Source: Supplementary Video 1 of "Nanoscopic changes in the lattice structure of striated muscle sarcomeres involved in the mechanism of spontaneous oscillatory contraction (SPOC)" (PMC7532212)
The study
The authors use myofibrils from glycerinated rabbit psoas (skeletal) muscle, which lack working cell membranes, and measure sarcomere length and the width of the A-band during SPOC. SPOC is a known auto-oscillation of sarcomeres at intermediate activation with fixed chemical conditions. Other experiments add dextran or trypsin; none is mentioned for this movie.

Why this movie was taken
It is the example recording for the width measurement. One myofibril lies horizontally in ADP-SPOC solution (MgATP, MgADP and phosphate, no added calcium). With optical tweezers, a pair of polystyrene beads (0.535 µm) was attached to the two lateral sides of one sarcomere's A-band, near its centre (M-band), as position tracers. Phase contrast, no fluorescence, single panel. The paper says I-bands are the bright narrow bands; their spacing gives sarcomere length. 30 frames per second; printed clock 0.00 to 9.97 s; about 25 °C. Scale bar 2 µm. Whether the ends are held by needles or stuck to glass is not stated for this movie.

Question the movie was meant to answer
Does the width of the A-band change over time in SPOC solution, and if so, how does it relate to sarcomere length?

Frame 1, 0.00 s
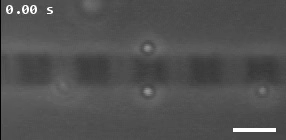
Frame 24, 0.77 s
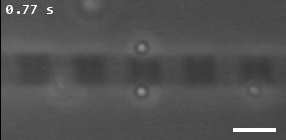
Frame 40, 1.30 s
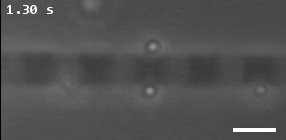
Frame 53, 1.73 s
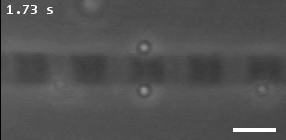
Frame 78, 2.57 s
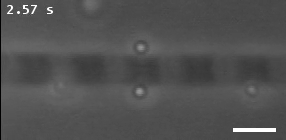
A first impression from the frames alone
The A-band widens as its sarcomere shortens and narrows as it lengthens, in every full cycle. Seen: in the notes' measurements the paired beads are about 2.05-2.06 µm apart near 1.1-1.2, 2.87, 4.67, 6.43 and 9.33 s, when the sarcomere is short. They are about 1.99-2.00 µm apart near 1.53, 3.23, 4.93, 6.67 and 8.40 s, when it is long. Five narrowings of about 3.3-4.7% of the bead-corrected width exceed the frame-to-frame scatter. Established: without a membrane, the lattice need not conserve volume. Inference: cross-bridge force and filament spacing probably form a lateral part of the oscillation. The peak-to-peak swing is close to constant volume but does not prove it.

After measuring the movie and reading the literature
Muscle unit narrows whenever it lengthens
In the one bead-marked unit of this oscillating muscle thread, all five sudden lengthenings came with a 4-5% narrowing, followed by slow re-widening as it shortened; the source paper reports and plots this result from the same movie.

In one bead-marked A-band, all 5 of 5 full lengthenings of the sarcomere came with a narrowing, followed by slow widening as it shortened. This is real, and it is the central published result of the source paper, drawn from this movie.

The limits come first. There is one bead pair, one view and no second movie. Two unmarked neighbours could be measured by their phase edges. The right one narrows in 5 of 5 of its lengthenings; the left one widens in 5 of 5, although the method recovers an injected 4% stretch. An out-of-focus bead beside the left band may disturb its edge, but I did not test that. So I claim the relation for the marked A-band only. The time-shift null is also weak because the signal is periodic, and the incomplete event at the end of the movie shows no clear narrowing.

The evidence for it is solid. Five narrowings of 3.7-5.0% (55-76 nm) accompany lengthenings of 9.8-11.5%, against width noise of about 5 nm. Zero-lag correlation is -0.65 to -0.68, with p = 0.006 against phase-randomised surrogates; all 6 cycle segments are negative, between -0.45 and -0.82. Known bead shifts are recovered. Relative to the neighbours' midline both beads move inward in 5 of 5 events. Bead contrast does not follow width, and the correlation survives removal of contrast, tilt and position at -0.62. Out-of-plane roll cannot be excluded from one view.

What is seen is geometry. That bead spacing reports filament spacing, and that spacing and cross-bridge force form part of the rhythm, is inference and the authors' model. Volume is only roughly constant: fast-phase exponents run from -0.39 to -0.51, but length times width squared still rises with length, r = 0.60. The authors also say constant volume is not strictly maintained.

The supplement says this movie is analysed in Fig. 2A, which plots both traces. The paper reports n = 8 samples and shows another recording at three mean lengths. An earlier SPOC study had recorded image-based width against length with the same inverse relation.

One residue remains: half-narrowing precedes half-lengthening by 20-110 ms in 5 of 5 events and follows the left neighbour in 4 of 5. With one A-band in a travelling wave, this is a lead, not a finding.

Verdict: real, correctly seen, mechanism untested here, and already published in the source.

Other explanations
1. Roll, focus or tilt of the bead pair mimicking narrowing (about 6%). For: the pair tilts by about 2-3 px just before each lengthening, the tilt half-time being earlier than the narrowing in 5 of 5; the left neighbour does not narrow. Against: full Euclidean distance used, contrast uncorrelated with width, partial r -0.62, the right neighbour narrows in 5 of 5. Out-of-plane roll cannot be excluded from one view.
2. Optical or locating bias (about 2%). For: phase halos surround the beads. Against: injected shifts are recovered, two locators agree at r = 0.96, swings exceed 1 px.
3. Neighbouring sarcomeres also set the width, in addition to own length (about 35%, an addition and not a replacement). For: narrowing half-time precedes own lengthening in 5 of 5 (by 20-110 ms), and left-neighbour lengthening precedes narrowing in 4 of 5; regression weights -0.59 left, -0.37 own. Against: event 4 of 5 reverses the left-neighbour order by 10 ms; neighbours in a travelling wave are delayed copies, so order does not show cause; length is noisier than width.

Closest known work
PMC7532212 (source, opened): same movie, measurement and conclusion. Difference: it averages the shortening phase to about 2% (about 40 nm quoted), while I measure 3.7-5.0% peak to trough in the fast phase; it quotes 4-6% for Fig. 3.
PMC6597731 (opened in passages): a 2019 SPOC study with image-based A-band width against length (its Fig. 3c). Same inverse relation; also discusses scatter from lateral alignment with neighbours and a slower change of width than length. Differs in using image width, not beads.
PMC4832248 (opened in passages, a check, which held no spacing result; abstract): strain reduces lattice spacing in myofibrils. Static, not oscillating.
PMC7687892 (opened in passages): hyperthermal oscillations in cardiomyocytes, model with lateral elasticity; no width measurement in the passages read.
Nearest: the source itself. Left as new: nothing in the main finding; only the untested timing offset.

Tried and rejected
First edge method on neighbours (gradient peak) was too noisy; a half-level method passed its injection control and gave 1 of 2 neighbours agreeing. Gaussian amplitude and sigma as focus readouts ran away in some frames; contrast used instead. Half-sarcomere lengths from bead position were unreliable, with a 315 ms lag for the left half. Circular-shift null: near-failure because the signal is periodic. Frame-difference correlations are weaker: -0.33 over 5 frames, -0.57 over 10. The right neighbour's edge width did not track the marked A-band's bead width at zero lag (r = 0.18).

